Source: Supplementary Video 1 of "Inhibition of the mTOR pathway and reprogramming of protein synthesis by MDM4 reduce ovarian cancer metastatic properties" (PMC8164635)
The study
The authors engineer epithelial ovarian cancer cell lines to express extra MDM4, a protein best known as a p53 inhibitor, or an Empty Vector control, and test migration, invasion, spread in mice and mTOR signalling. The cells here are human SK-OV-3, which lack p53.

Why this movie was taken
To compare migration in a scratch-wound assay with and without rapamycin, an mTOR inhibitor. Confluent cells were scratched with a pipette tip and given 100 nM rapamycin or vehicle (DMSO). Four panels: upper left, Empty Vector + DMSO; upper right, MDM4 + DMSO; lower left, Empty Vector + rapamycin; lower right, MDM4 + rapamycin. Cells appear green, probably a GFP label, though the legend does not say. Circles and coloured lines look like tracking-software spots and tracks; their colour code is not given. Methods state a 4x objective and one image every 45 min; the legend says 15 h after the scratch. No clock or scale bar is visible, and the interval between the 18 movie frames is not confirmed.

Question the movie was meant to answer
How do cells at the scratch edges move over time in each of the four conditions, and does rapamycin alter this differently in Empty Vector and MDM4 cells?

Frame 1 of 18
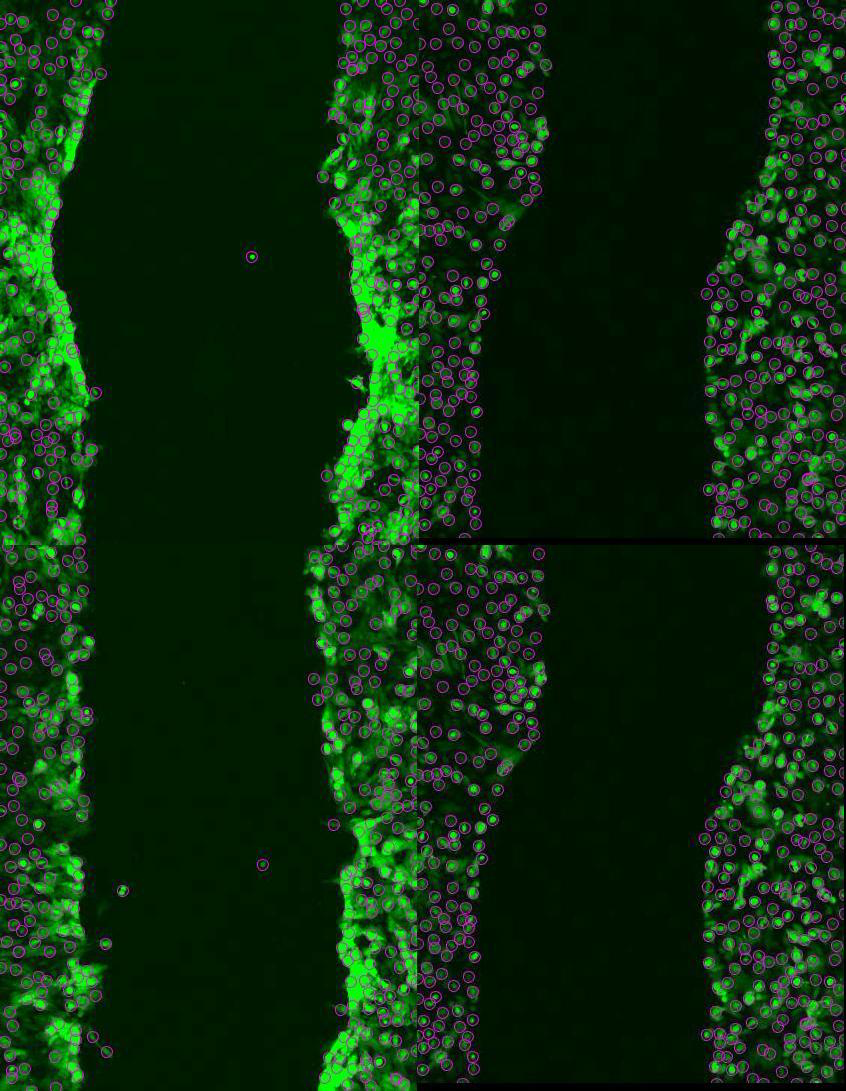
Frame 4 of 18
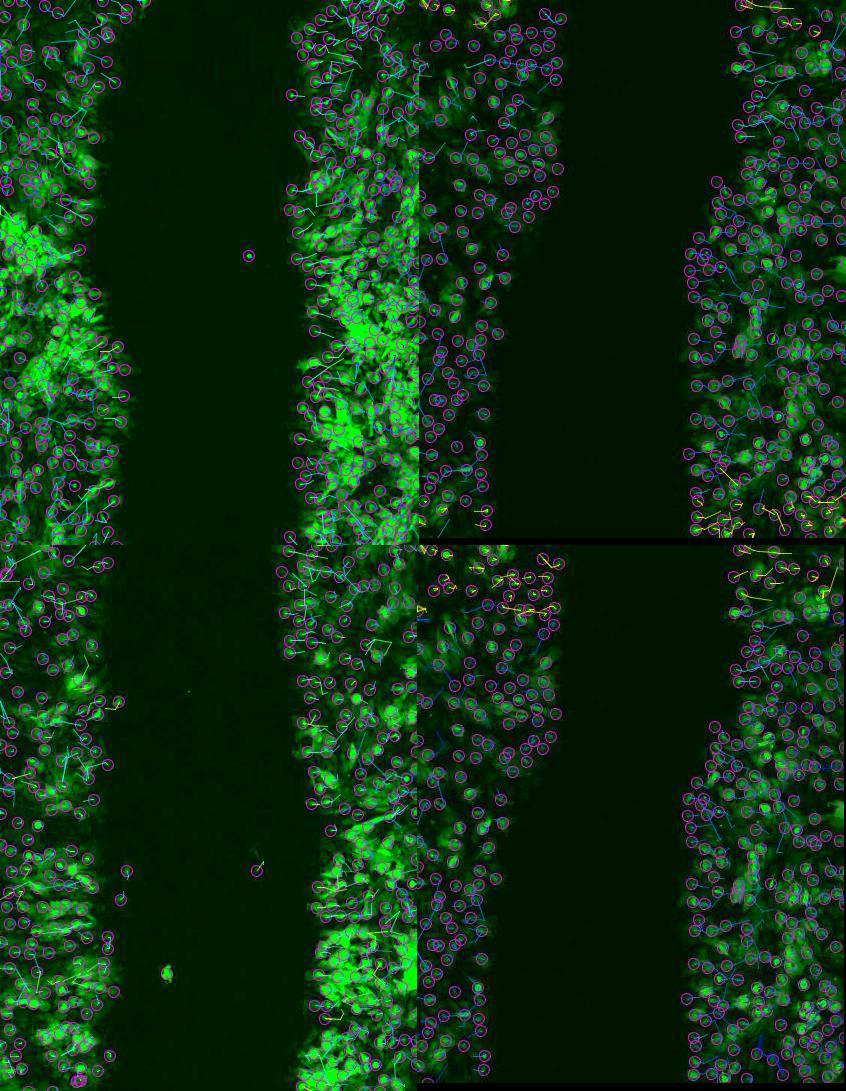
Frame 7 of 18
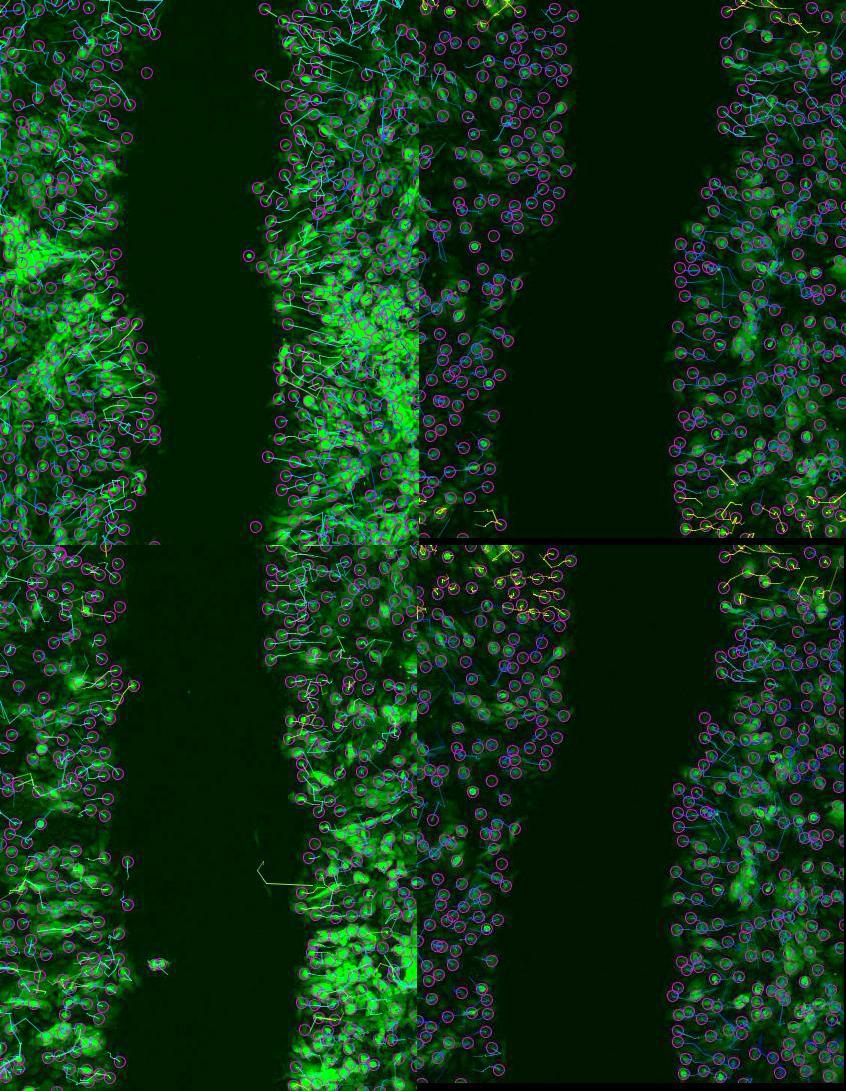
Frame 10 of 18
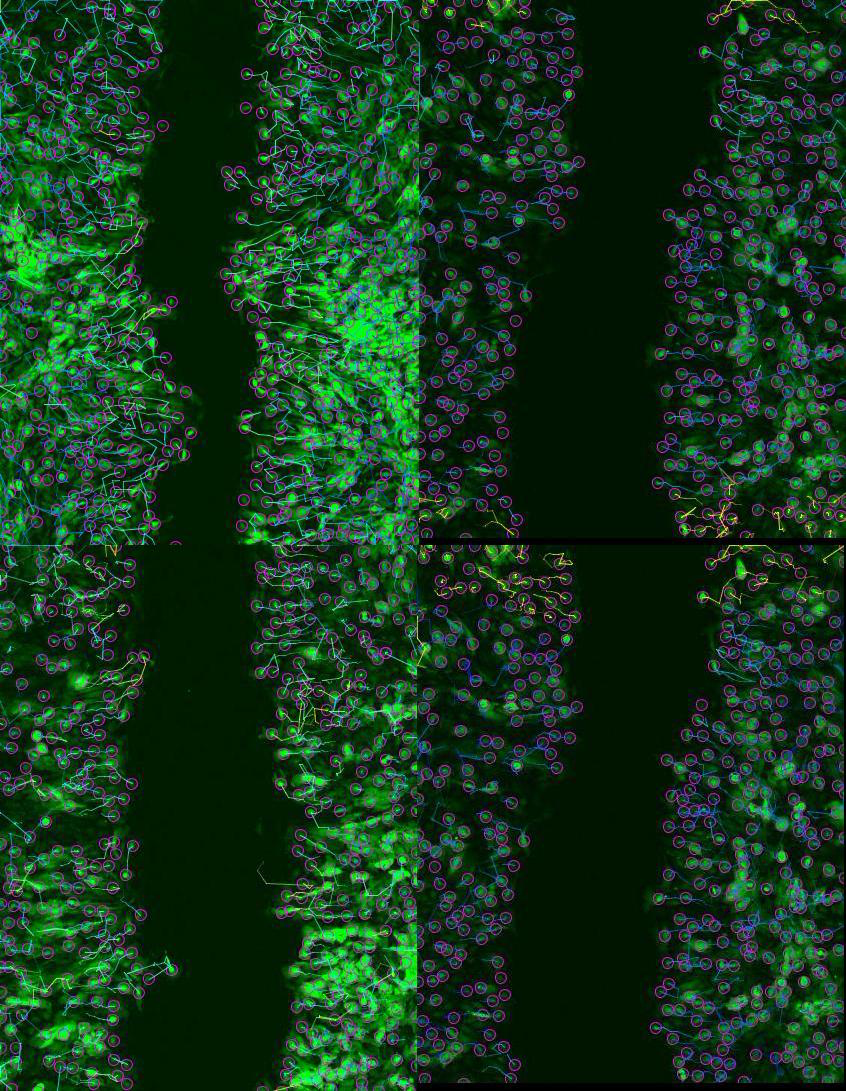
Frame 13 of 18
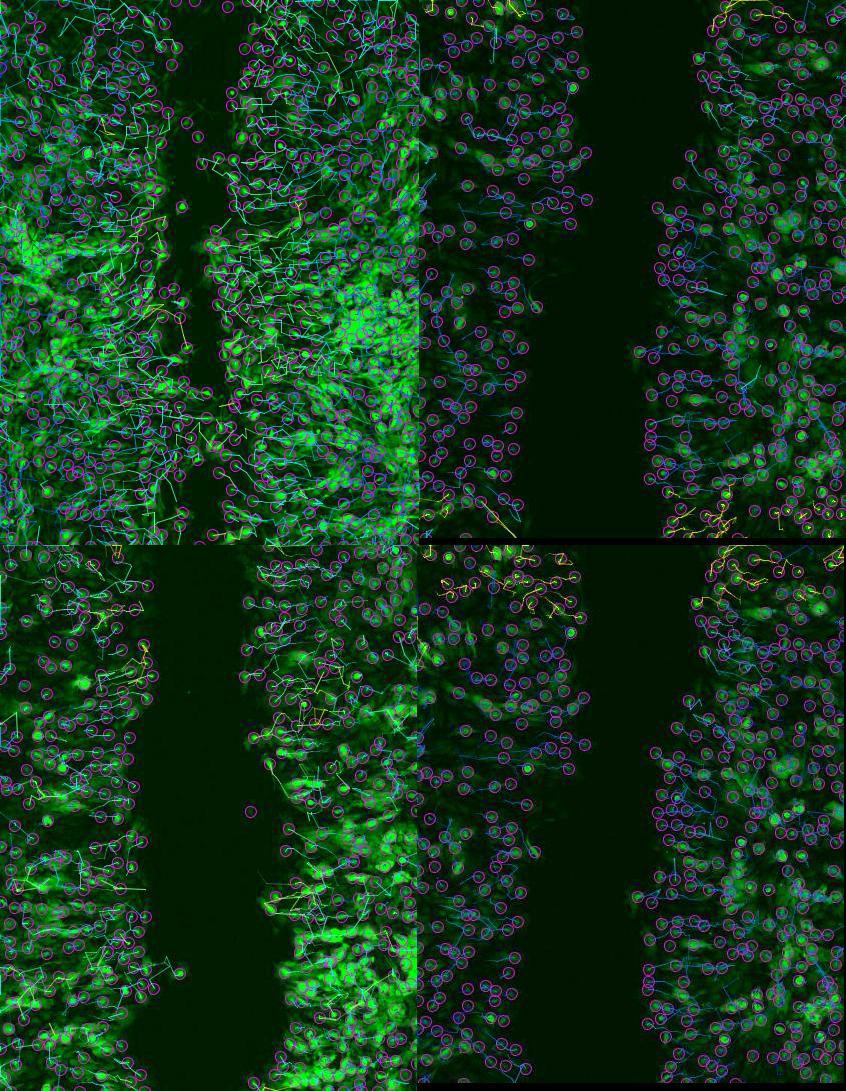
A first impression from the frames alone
The two MDM4 panels appear to show one field twice. Seen: the stepped margins, cell arrangement, gap narrowing and late bright bodies, including an apparent division, match between the panels from first frame to last, with a slight offset. Established: separately scratched cultures do not share cell positions and division times. Inference: the same recording was probably placed in both panels, perhaps with different crops or tracking. The movie then contains no DMSO versus rapamycin comparison for MDM4 cells. It also cannot show which label, if either, is correct. This concerns the movie only, not necessarily the paper's quantified data.

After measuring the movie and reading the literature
Both MDM4 panels show the same rapamycin recording
In all 18 frames the movie's "MDM4 untreated" and "MDM4 plus rapamycin" panels show the same cells with a slight shift, and a supplementary figure indicates that the recording is the rapamycin one, so this movie cannot show what the drug does to MDM4 cells.

Two checks could not be run. I had no raw files or stage positions, and Fig. S5b could only be compared by eye.

The question was whether rapamycin slows wound closure differently in MDM4 and Empty Vector SK-OV-3 cells. This movie cannot answer it for MDM4 cells, because its two MDM4 panels contain the same cells in 18 of 18 frames.

After masking the coloured overlays, registering the two panels gave one fixed offset in every frame, with correlation 0.70-0.82; no distant offset exceeded 0.06. Of the six possible panel pairs only this one matched; the other five stayed at or below 0.073. Each frame matched its same-numbered partner, 18 of 18, and correlation fell to about 0.44 one frame away. Of the tracking circles, 92-99% coincided within 3 pixels in every frame, against 6-8% at wrong offsets. Gap width fell from 222 to 100 pixels in one panel and from 221 to 98 in the other. The one late, apparently dividing cell that I examined closely appears in both at the same time.

The match is not pixel-perfect. Correlation drops as track lines accumulate, 1-8% of circles lack a partner and gap widths differ by up to 7 pixels, and some tracks differ on the same cells. Different crops and separate tracking would explain this; I infer that.

The first reader thought the correct label could not be determined. Fig. S5b largely settles it. Its MDM4 + rapamycin image at T0 shares the movie's stepped margins and recognisable cells, including a wedge-shaped cell on the left step and a hooked cell on the right margin. MDM4 without drug is a straight scratch with two bright bodies in the gap, absent from the movie. Fig. 6d also shows different fields for the two conditions. The upper-right panel is therefore most likely the rapamycin recording in the DMSO position, if those figures are correctly labelled.

The consequence is limited. The text cites the video for the similar behaviour of rapamycin-treated Empty Vector and MDM4 cells, and both conditions seem to be present. Untreated MDM4 is missing, so the legend's title, that rapamycin is ineffective in MDM4 cells, would be suggested by construction. The plotted MDM4 values differ with and without drug, and nothing here shows that they are affected. How the substitution happened is untested, and I make no inference about intent.

Duplicated or shifted panels are a described kind of problem, and I found no correction notice. This is a presentation artefact, useful to anyone reusing the movie, with no new biology.

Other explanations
(1) Separate wells with similar scratches: excluded; 92-99% of hundreds of circles coincide in each of 18 frames against 6-8% at wrong offsets; <0.1%. (2) One well imaged twice, or overlapping fields of one well: would still be a single treatment; same-frame timing in 18 of 18 and a constant offset speak against it, but without raw files it is not strictly excluded; about 1%. (3) Overlay alone makes the correlation: overlays were masked, though imperfectly; cell bodies also match by eye and track lines differ; <1%. (4) Decoding fault copying a panel: the crop offset and different tracks point to the published rendering; <1%. (5) The recording is really MDM4 + DMSO and LR is the wrong panel: contradicted by Fig. S5b at cell level and by Fig. 6d in gap shape, unless both figures are swapped too; about 4%.

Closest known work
Nearest opened: PMC4941872, Bik et al. 2016 (opened). Same: panels presented as different conditions that are identical (Category I) or are overlapping fields shifted against each other (Category II; the offset here fits this formally); it says Category I most likely reflects honest error. Different: the passages read concern figures and not this paper or movie. PMC8164635 (source, opened): same experiment; Figs. S5b and 6d show distinct MDM4 fields; the duplication in Video S1 is not reported. PMC5341177 (search listing only, not opened): MDM4 restrains mTORC1; no bearing on the duplicate. Left as new: only this particular instance.

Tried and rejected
Gap area by fixed brightness threshold: rejected, as it fails in the Empty Vector panels, whose gap background is brighter; replaced by the longest dark run per row. Matching frame-1 circle counts (UL 230, UR 324, LL 249, LR 296) to the n values of Fig. 6g (392, 229, 170, 232): they do not correspond, so nothing is concluded about that plot. Time-shifted copy: rejected. Duplication of any other panel pair: none found within +/-14 px. Correction notice: none returned.

